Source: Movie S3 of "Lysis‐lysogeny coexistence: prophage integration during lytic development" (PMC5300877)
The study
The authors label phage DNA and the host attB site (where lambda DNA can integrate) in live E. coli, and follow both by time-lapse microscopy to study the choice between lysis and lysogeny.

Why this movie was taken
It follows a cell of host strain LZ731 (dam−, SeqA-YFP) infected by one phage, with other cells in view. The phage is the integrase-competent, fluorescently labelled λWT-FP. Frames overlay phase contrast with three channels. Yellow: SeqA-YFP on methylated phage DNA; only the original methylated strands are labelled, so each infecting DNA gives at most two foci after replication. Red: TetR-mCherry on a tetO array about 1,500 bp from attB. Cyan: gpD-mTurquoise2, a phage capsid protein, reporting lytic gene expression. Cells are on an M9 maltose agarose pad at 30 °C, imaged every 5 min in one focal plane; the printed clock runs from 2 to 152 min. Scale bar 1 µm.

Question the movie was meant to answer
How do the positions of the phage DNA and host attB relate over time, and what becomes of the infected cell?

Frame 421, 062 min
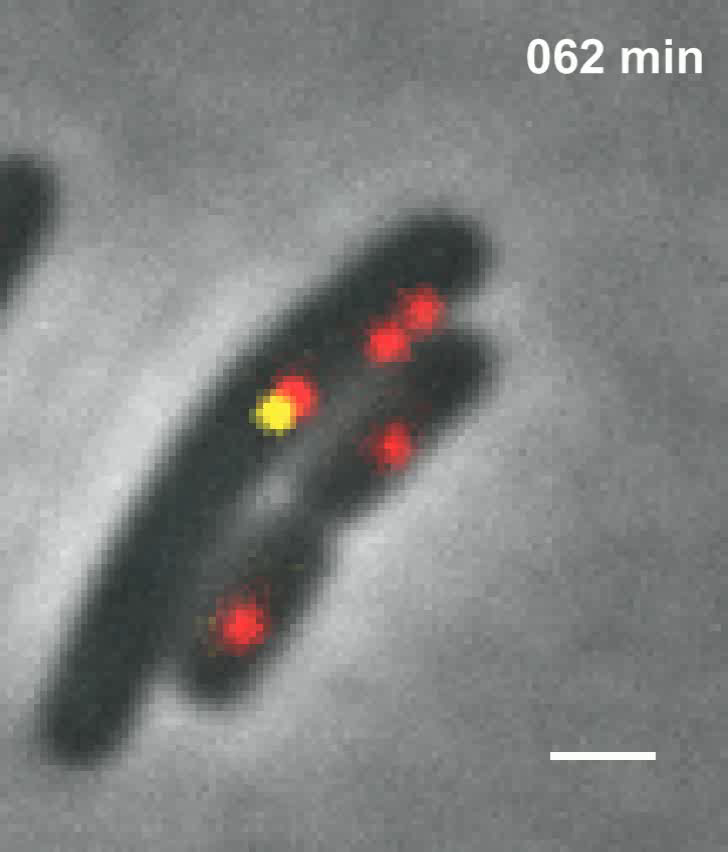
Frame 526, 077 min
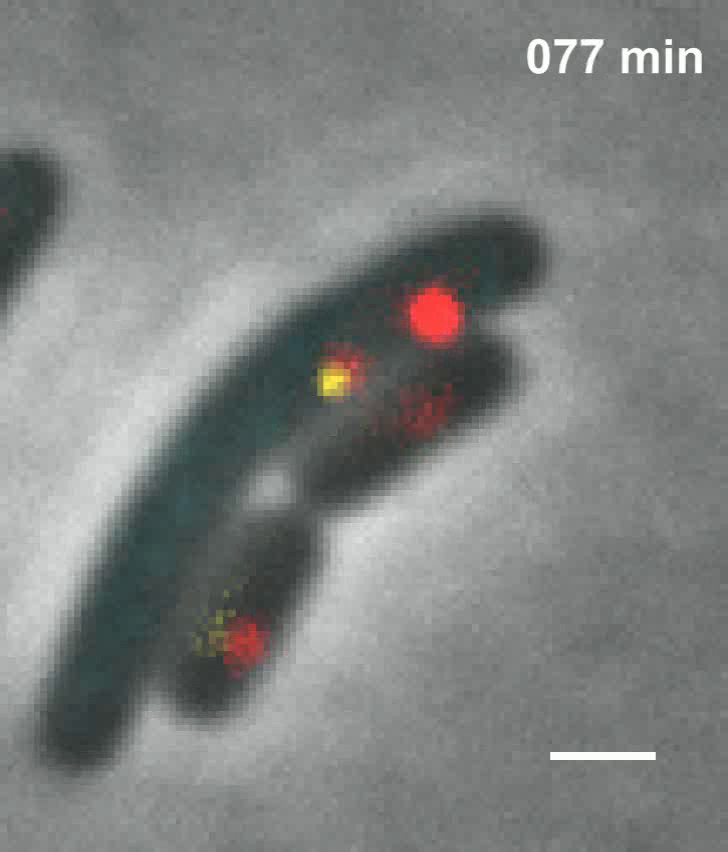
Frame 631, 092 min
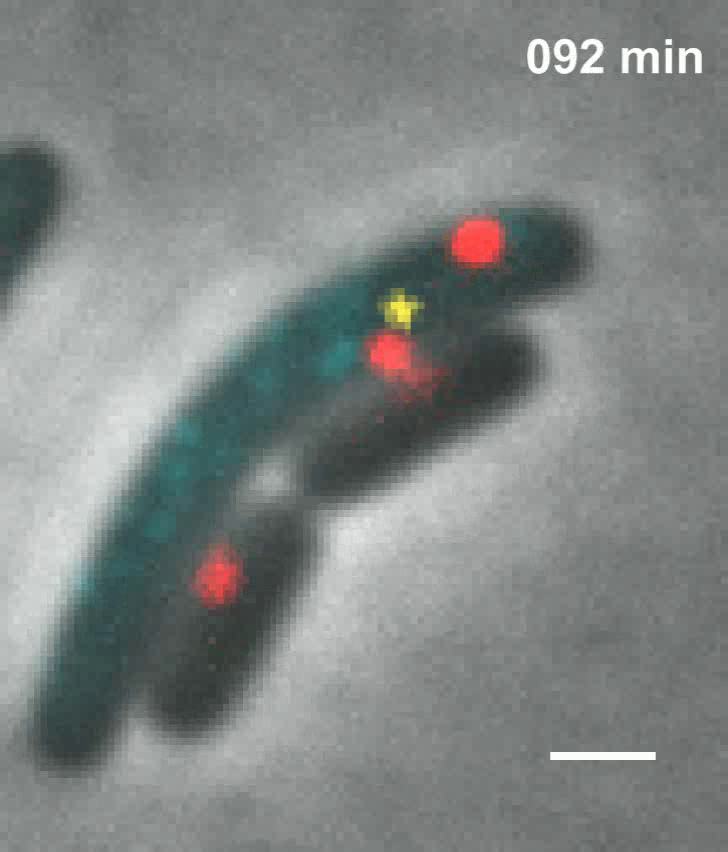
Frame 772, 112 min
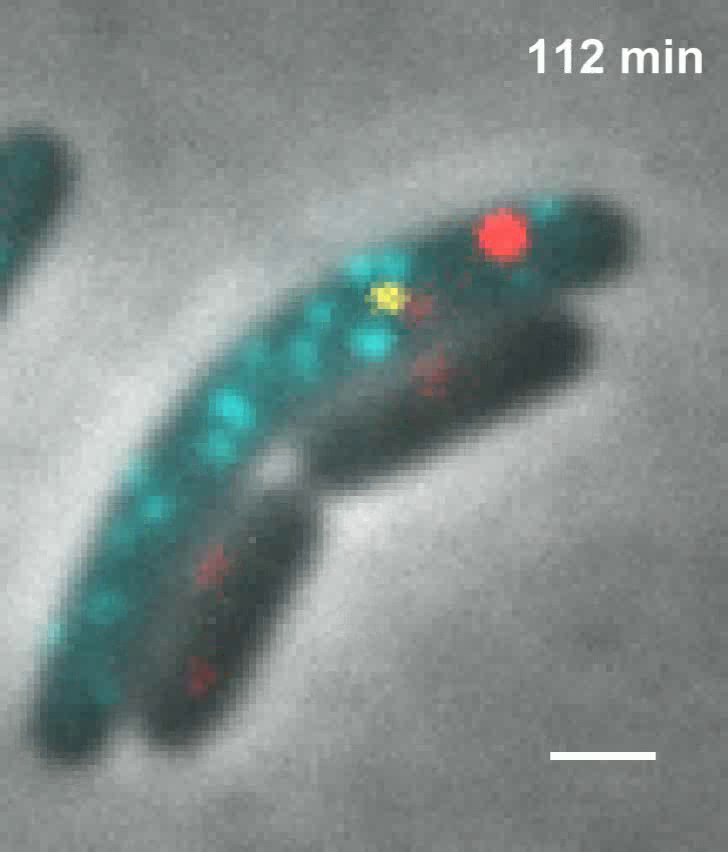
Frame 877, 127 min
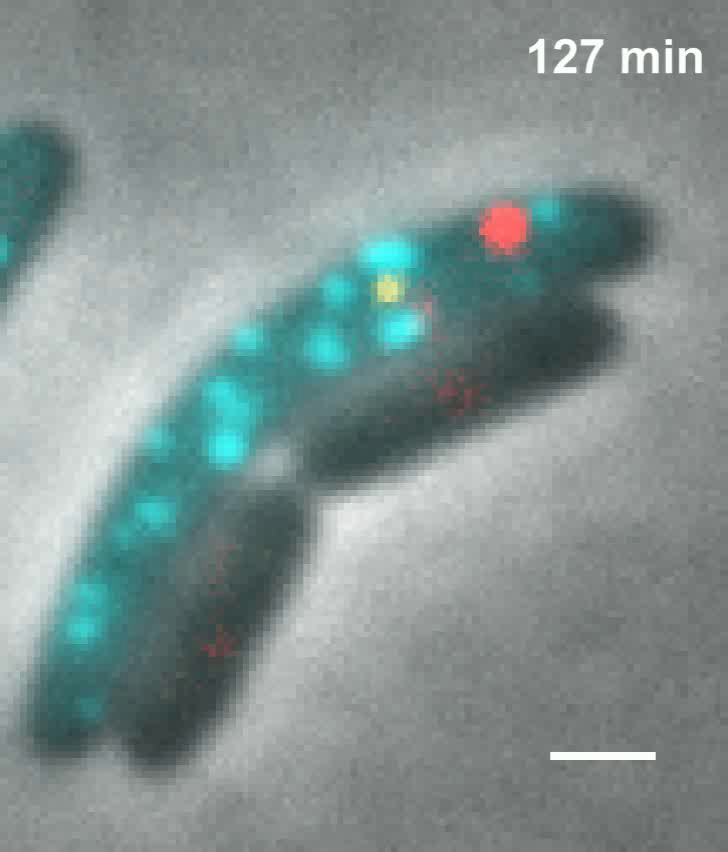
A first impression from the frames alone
Phage DNA settles beside attB for over an hour while the same cell makes capsid protein and then lyses. Seen: after earlier contacts that broke up (7, 22, 42-47 min), SeqA-YFP and one attB stay about 0.2-0.5 µm apart at every time point from 62 to 127 min, while gpD-mTurquoise2 rises and the cell lengthens. The gap opens at 92 and 102 min, with the pair's orientation turning, yet it closes again. Known: integration would hold the two loci about this close. Inference: one labelled phage DNA may have integrated while unlabelled copies drove lysis, so lysogenic and lytic steps could coexist in one cell. Spatial confinement, as in the study's integrase-negative movie, could look the same.

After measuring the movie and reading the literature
Phage DNA lingers beside attB before lysis
In one infected bacterium the viral DNA stayed within half a micrometre of its host insertion site from about 62 minutes until the cell burst, which is the source paper's own example, and one cell infected by an integrase-defective virus looks much the same.

Lambda DNA normally joins the E. coli chromosome at attB when the cell becomes a lysogen. The reader noticed phage DNA resting beside attB in a cell that still made capsid protein and burst, and suggested that lysogenic and lytic steps coexisted.

The needed test, a recombination-junction assay on this cell, cannot be done on a movie, and the available control speaks against using closeness as proof. In the one integrase-negative cell filmed (S4), phage DNA and attB also lie within 0.5 µm at 13 of 15 times from 60 to 131 min.

The sighting itself holds, in one cell. Phage DNA is within 0.5 µm of attB at 4 of 12 times before 62 min and at 13 of 13 measured times from 62 to 127 min, mean 0.34 µm. The 122 min point could not be measured. The published trace agrees. Capsid colour rises about sevenfold meanwhile. Late points rest on a fading attB focus.

Comparisons are one cell each. The wild-type lytic cell in S1 is close at 9 of 36 times, with at most four in a row; the lysogen in S2 at 22 of 31. The S3 pair is tighter than S4 (0.34 against 0.43 µm), which leans toward integration, but time points are not independent. The pair's relative motion is about the same in both, 0.25 and 0.28 µm per step, which leans the other way. Steps are more correlated in S3, yet an unpaired attB also moves partly with the phage DNA.

The paper prints all of this. The cell is its Fig. 2A, named lyso-lysis. The authors show the integrase-negative counterpart and state that some events are false, because attB drifts to where phage DNA lies. At one infecting phage the wild-type rate is only modestly above the integrase-negative rate. Their firmer evidence is junction product in cell-free lysate with wild type and none with the mutant. The Discussion proposes separate fates for copies of one phage DNA. A later paper shows phage DNA pushing attB aside in 108 of 179 lytic cells, a ready reason for closeness without joining; two other attB copies here do gather in one polar cluster.

Seen: persistent proximity, capsid production and lysis in one cell. Untested: the cause. Crowding alone is about 60% likely, integration about 35%. That integration precedes lysis in some cells rests on the paper's population assay, not this movie. The observation is accurate, and it is the result the movie was published to show.

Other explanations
1. Real integration of the labelled DNA while unlabelled copies drive lysis (authors' reading): about 35% for this cell. For: integrase-dependent excess in Fig. 2C; attL-junction product in cell-free lysate, about 3.5% of E. coli DNA by 90 min for wild type and none for int-; tighter gap. Against: S4 and the similar relative motion. The gap opening and turning is neutral: the paper reports such separations after integration in lysogens.
2. Unconfined random collision: under 5%. 13 of 13 points close after 62 min, against 4 of 12 before in the same cell and 9 of 36 in S1.
3. Projection or display artefact as the whole cause: under 5%. The approach from 52 to 62 min is clear and the published trace agrees, but the late points rest on a dim focus.

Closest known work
PMC5300877 (opened): same cell, same observation, same interpretation, with the integrase control and junction PCR. Nothing is left as new.
PMC7393140 (passages opened): expanding phage DNA pushes attB to one side in 108 of 179 lytic cells, and phage and host DNA do not seem to mix. Same polar attB movement; differs in giving phage expansion as the cause and in not testing this pairing in the passages I read.
PMC5303824 (passages opened): lytic and lysogenic programmes together in 67 of 1,006 infected cells, with delayed lysis. Differs in using expression reporters and mixed infections.

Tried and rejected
Step correlation as proof of linkage: higher in S3 than S4, but confounded by cell movement and few steps. Relative step size: no clear difference between S3 and S4, which goes against integration as the needed cause. Permutation test of mean gap: p = 0.02 but time points are serially dependent. Recovering the 122 min red focus with other colour rules failed. Supplementary figure images would not open. My earlier wording that S1 shows only passing contacts is narrowed: it has one run of four close points at 0-15 min. Searches gave no closer report than the source paper.

